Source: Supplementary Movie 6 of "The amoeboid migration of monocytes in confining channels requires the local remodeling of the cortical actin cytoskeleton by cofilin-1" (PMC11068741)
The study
The authors place THP-1 cells, a human acute monocytic leukemia line used as a model for monocytes, in narrow VCAM-1 coated PDMS microchannels that simulate the confines of the microvasculature. They film the cells live and test what actin remodeling factors and myosin contractility do in their migration.

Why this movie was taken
It is part of the work on where the actin severing factor cofilin-1 is found in cells. It shows one live THP-1 monocyte-like cell, which the caption classes as motile, expressing cofilin-1-EGFP; no siRNA or drug treatment is stated. There is a single panel. The EGFP signal is shown in pseudo color, so colors represent signal intensity, not different markers; no color key is given, but white and red/magenta probably mark the highest signal and blue the lowest. The channel is 3 µm high, 8 µm wide and 100 µm long and appears to run vertically in the frame. The printed clock runs from 0 to 145 min over 30 frames, so about 5 min apart. There is no scale bar.

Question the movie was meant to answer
How is cofilin-1 distributed within the cell in a confining channel, and does that distribution change over time?

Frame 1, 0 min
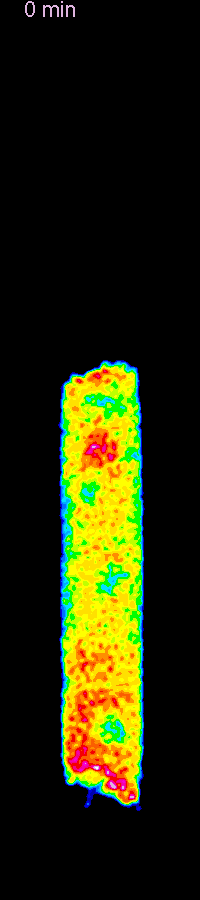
A single monocyte-like THP-1 cell is wedged in a VCAM-1 coated channel, which it fills from wall to wall. Taking the 8 µm channel width as a ruler, confinement has stretched it into a column roughly 42 µm long with two blunt ends. In motile leukocytes generally, actin assembly extends the front while myosin II contraction pulls up the rear. Cofilin-1 severs and disassembles older filaments, recycling monomers and sometimes creating new ends for growth. Cofilin-1-EGFP reports where the protein is, not whether it is active, since phosphorylated cofilin, which cannot bind actin, glows equally. The movie asks whether cofilin gathers at particular sites and whether those sites shift as the cell moves.

At this moment cofilin-1 fills the whole cytoplasm, as expected of an abundant, diffusible protein, but it is uneven. It is richest at the end carrying a thin process, concentrated in a band just inside the margin; the opposite end has only a slight rim enrichment and a separate cluster deeper in. Small cofilin-poor patches are probably organelles or vesicles excluding it. The thin process could be a retraction fibre, marking a rear, or a small protrusion; one frame cannot establish polarity.

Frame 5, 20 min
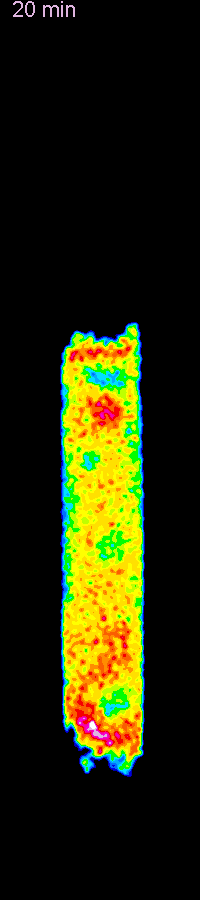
The monocyte has crept about 3.5 µm along the channel, with the end opposite the thin process leading, so its polarity is now clear. The internal cofilin-rich cluster and the more rearward cofilin-poor patches travel together, so the whole body is translocating, unevenly, with about 2 µm of it between 5 and 10 min. The patch nearest the front is less fixed: the cluster closes on it by about 1 µm. With no fixed landmark, I can't exclude some stage drift.

At the front, short protrusions form and are replaced within 5 min, including a rounded knob at 10 min. Just behind them, cofilin-1 builds from a slight rim into a band across the cell, peaking at 10–15 min and dimming slightly by 20. Cofilin there probably turns over the actin supporting these protrusions, though actin is unlabelled and blebs are possible.

The rear keeps the strongest cofilin-1, probably where contracted cortex is dismantled. A thread about 3 µm long trails from one rear corner at 5 min and is gone at 10, as the rear pulls in with the body step; this fits a retraction fibre and favours the earlier rear interpretation. Cofilin-poor tatters at 20 min may be similar. Cofilin-1 is thus enriched at both ends, more at the back.

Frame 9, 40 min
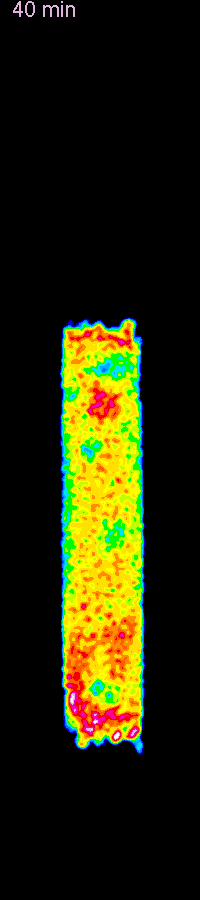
The monocyte has nearly stalled while cofilin-1 keeps rearranging at its ends. The internal cluster and cofilin-poor patches advance only about 1 µm, mostly between 25 and 30 min, then hold almost still, so polarity persists with little net transport.

At the rear, cofilin-1 spreads from one oblique patch into an arc across the cell, then breaks into separate foci, some right at the margin by 40 min. Foci that shift within 5 min suggest exchange with changing cortical actin, though local cell thickness or aggregates could contribute. At 35 min a cofilin-rich knob bulges from a rear corner that had been drawn in at 30 min, and it is gone by 40. It is new outgrowth, perhaps a bleb, so not every rear process is a retraction fibre.

The front band also persists, bowing with the rounded edge at 35 min, while brief protrusions there yield little advance. Cofilin enrichment at the front therefore does not by itself mean fast movement.

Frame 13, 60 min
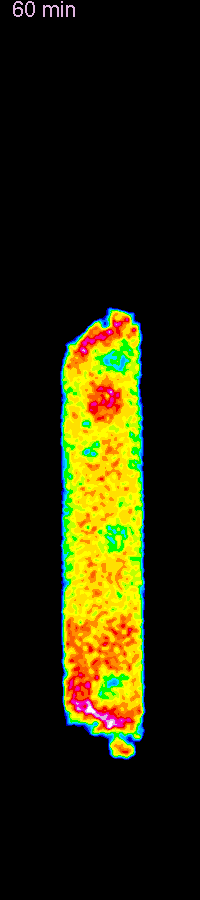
The monocyte is stalled but not quiet: both ends keep remodelling while the body goes nowhere. The internal cofilin cluster and cofilin-poor patches slip less than 1 µm rearward at 45 min and are back by 60, too little to call movement.

At the front, one corner pushes forward while the other draws back, leaving a slanted edge at 45 and 60 min with a knob between, at 55. The cofilin-1 band tilts with the edge, so it follows local cortical shape rather than holding a fixed position.

At the rear, the marginal foci are gone by 45 min. Lobes with less cofilin, some enclosing gaps, extend beyond a cofilin-rich arc, which brightens through 50–55 min and condenses by 60 into one oblique band along a drawn-in corner. A necked knob beyond it carries only moderate cofilin. Probably the band marks dense, contracting actin being disassembled, and the lobes are bleb-like or tethered membrane. Fainter enrichment also fills the rear quarter, though cell thickness could contribute.

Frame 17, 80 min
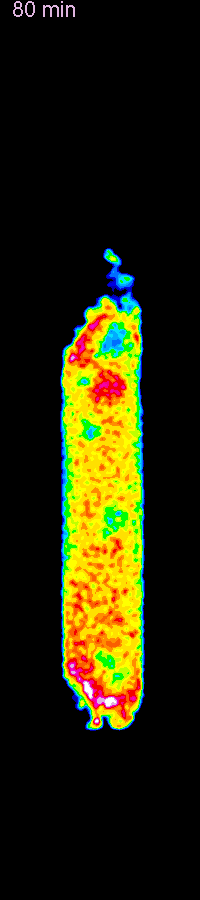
The monocyte resumes creeping forward, unevenly: the internal cofilin cluster and cofilin-poor patches advance about 1.2 µm, mostly at 60–65 and 75–80 min, with a pause between. At 70 min the front sends out a thin, cofilin-poor process, which is shorter by 75; by 80 min a beaded one reaches about 5 µm ahead. It extends beyond any earlier position of the edge in this movie, so it is probably new outgrowth, not a retraction fibre; its weak signal may simply reflect little volume. The cofilin-1 band stays behind it, following the drawn-in front corner.

At the rear, the knob is replaced by a trailing process, a beaded thread at 70 min, and is largely withdrawn by 75, as expected of a tether. One rear corner draws in by about 1.5 µm at 70 min, slackens by about 1 µm at 75, then draws in further by 80. The cofilin-1 band lining it is brightest at 70, dims at 75 and brightens again at 80, in step with the corner. That fits disassembly in contracting cortex, although the pull at 70 min moved only the rear margin, not the body. Of two new knobs at 80 min, one holds a peak-level focus, so rear lobes are not always cofilin-poor.

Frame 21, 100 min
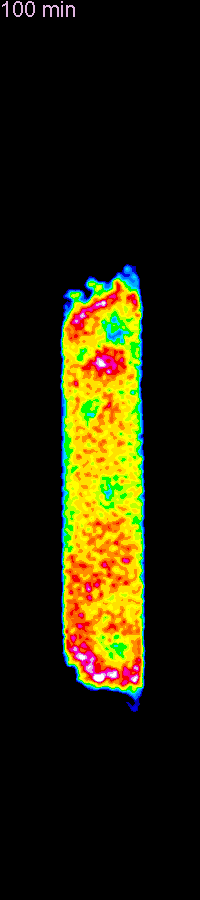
The monocyte accelerates, advancing about 2.3 µm, and its two ends keep pace with each other rather than the front going first. Both margins and the internal cofilin cluster gain roughly 1.3–1.7 µm by 95 min; all three then step together by about 1 µm by 100. The front's long beaded process is mostly gone by 85 min, so it did not itself become the new front. Instead, the drawn-in front corner fills out, by about 2 µm between 90 and 95 min and nearly as much again by 100. The cofilin-1 band behind it brightens abruptly at 85 min, before the corner fills, then flattens with the edge; it could mark faster filament turnover there, but actin is unseen.

At the rear, a beaded tether trails along the wall at 85 min and has gone by 90. Ragged lobes remain at 95, then withdraw by 100, leaving a smoother margin, a faint thread and a broad, peak-level cofilin-1 arc. That fits actomyosin contraction, with cofilin probably dismantling compacted cortex, though compaction could also concentrate the signal. The internal cluster brightens only slightly, back to about its starting contrast. Because both end bands existed during the stall, their presence alone does not explain this advance.

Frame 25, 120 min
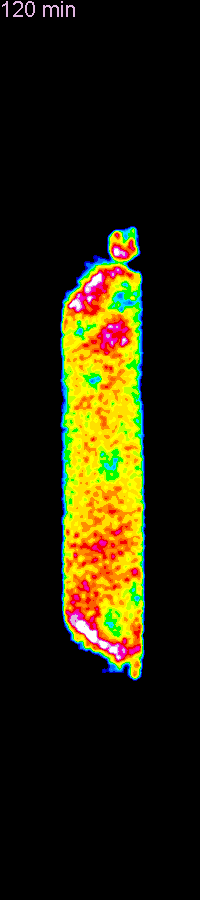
The monocyte keeps moving forward in a pause-and-step pattern. Between 100 and 110 min the cell body advances only about 0.5 µm while both ends reshape; the internal cofilin cluster and cofilin-poor patches then move about 2 µm by 120 min. The rear follows closely, so cell length changes little and the ends stay coupled.

At the rear, lobes emerge by 105 min, one with a peak-level focus, and then retract. The separate cofilin-1 foci join into an oblique band at 110 and a bright, nearly wall-to-wall arc at 115, as the rear margin and body step together. That timing fits a contracting cortex being disassembled, but a bright oblique band at 70 min brought no body advance. By 120 the arc is strongest along one drawn-in corner again.

At the front, the band flattens at 110. At 115 min a small knob and a thin process with an isolated tip appear ahead of it. By 120 the band brightens to near rear levels along a corner that lags while the rest of the edge moves on. Beside it, a necked knob about 3 µm across bulges ahead, cofilin-rich at its base. It is probably a bleb acquiring cortical actin, though actin is unseen; in melanoma cells confined to 3 µm, cofilin-1 also gathers at the necks of large leader blebs [PMC8253594].

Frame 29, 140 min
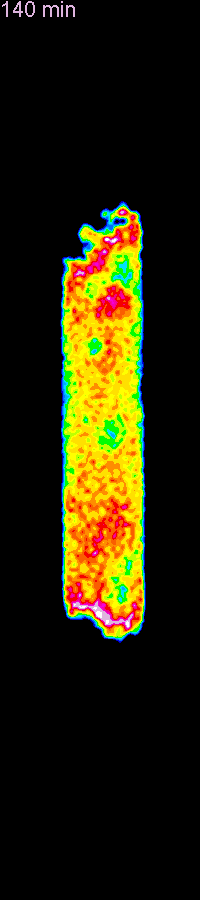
The monocyte takes its steadiest run of steps so far, about 3.2 µm, nearly all of it after 125 min, judging by the internal cofilin cluster and cofilin-poor patches.

At the rear, cofilin-1 stays as an oblique band through 130 min, dimming at 125 while the rear margin pauses, then flattens into a wall-to-wall arc at 135 as the trailing corner pulls in by about 2–3 µm. This repeats the pairing of arc, rear retraction and body step seen at 115 min. It fits cortical contraction with disassembly, but neither is reported directly and the order cannot be resolved. By 140 min the arc is thinner.

At the front, the knob has gone by 125 min while the edge beneath it has advanced, as expected of a short-lived bleb being reabsorbed. The front band falls from its 120 min peak at the same time, so that brightening was brief, and the body steps that follow do so without it. A stalked, cofilin-rich bead at 130 min is also short-lived. A lacy set of processes with cofilin-rich foci reaches ahead at 135 min, then shortens and thickens along one wall, and the cofilin-1 band extends into its base. Unlike the earlier beaded process, this outgrowth is partly incorporated into the advancing front, probably as new cortical actin forms and turns over.

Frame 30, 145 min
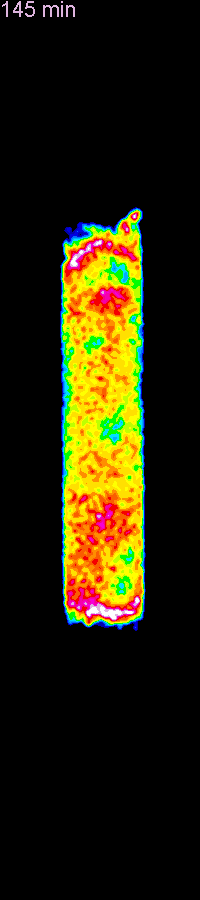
The monocyte's body nearly pauses, with the internal cofilin cluster and cofilin-poor patches advancing only about 0.5 µm, while both ends reorganise. At the front, the lacy processes collapse to a stub with two cofilin-1 foci, and the lagging corner fills out by about 2 µm. The oblique cofilin-1 band becomes a bright, convex arc 1–2 µm behind the new edge, with a faint, probably thin veil ahead. That spacing fits newer actin at the margin and older filaments being severed behind it, though actin is unseen.

At the rear, the trailing corner pulls in by about 1 µm, while the opposite corner stays put, and the margin squares off as the cofilin-1 arc thickens and brightens almost from wall to wall. This arc comes with rear retraction but little body movement, so I tie it to local retraction rather than to steps of the whole cell.

Across the movie, cofilin-1 persists at both ends, always stronger at the rear, but continually changes shape. Whether it drives movement remains untested here.

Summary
A THP-1 monocyte-like cell, squeezed into a column about 40 µm long, crawls slowly along its VCAM-1 coated channel. In migrating leukocytes generally, actin assembly extends the front, myosin contracts the rear, and cofilin-1 severs older filaments and recycles actin. Here only cofilin-1-EGFP is visible.

The internal cofilin cluster, used as a body marker, advances about 14 µm in 145 min, 0.1 µm/min on average. The cell moved fastest early (3.5 µm in 0–20 min, 2 µm of it in one step), slowed, stalled (30–60 min, 0.3 µm), resumed weakly (60–80 min), then stepped and paused, covering about 8.5 µm after 80 min. Apart from a slip of about 0.6 µm at 45 min, direction held. Both ends kept remodelling, even during the stall: the front made short-lived knobs and processes, while rear lobes and tethers formed and withdrew. The two ends usually moved together with the body, but the rear gained about 3 µm more than the front, so the cell ended shorter. Cofilin-1 bands and arcs repeatedly lined retracting rear corners (70, 80, 100, 115, 135, 145 min), fitting disassembly of contracting cortex, but not proving it.

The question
Cofilin-1 fills the cytoplasm but concentrates at both poles, more strongly at the rear in every frame, with a separate cluster behind the front. The bipolar pattern persists while its details change every 5 min. Rear cofilin-1 appears as marginal foci (40 min), an oblique band (70, 80, 120 min) or a nearly wall-to-wall arc (115, 135, 145 min). The front band begins as a slight rim, forms within 10 min, strengthens from about 85 min, and peaks briefly at 120 and again at 145 min.

The movie answers the descriptive question clearly for this one cell, but more generally only in part. Total signal stays nearly constant while the cell's area shrinks by about 6–7%, so cytoplasmic signal rises slightly everywhere; the end bands gain more than that. Without a volume marker, true enrichment is still not fully separated from local thickness, and the signal does not report activity. Bands during the stall show that enrichment alone does not predict advance. In the paper's companion movies, other motile cells carry LifeAct and myosin light chain at both poles too, so cofilin-1 lies where actin and myosin would be expected.

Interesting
The internal cofilin-1 cluster keeps a nearly fixed distance from the patch behind it, while its gap to the patch nearest the front varies by 1–2 µm. It could mark an actin-rich perinuclear or centrosomal region, or an aggregate of expressed protein. I am confident it persists, not what it is. Co-imaging DNA, centrosome and F-actin, plus FRAP, would distinguish these.

The rear band follows local retraction better than travel: after removing slow trends, it tends to be brighter at the end of intervals in which the rear margin pulled in more (rank correlation about 0.5), but shows no clear relation to body steps. The front band relates clearly to neither, and the fastest 20 min had the weakest front band. Disassembly might permit retraction, or retraction might compact cortex and its cofilin. My confidence is moderate for the rear association in this cell and low for any cause. Comparing many cells with F-actin and soluble volume markers, plus acute cofilin inhibition, would test it.

Both poles make transient knobs, some holding cofilin-rich foci or bases (80, 120 min). These may be blebs rebuilding and dismantling cortex, suggesting that confinement favours pressure-driven outgrowth; in confined melanoma cells cofilin-1 is enriched at leader-bleb necks and is needed, with ADF, for normal bleb retraction [PMC8253594]. I am moderately sure they are transient outgrowths, less sure they are blebs. Membrane and F-actin labels at second-scale intervals, with blebbistatin, would test this.

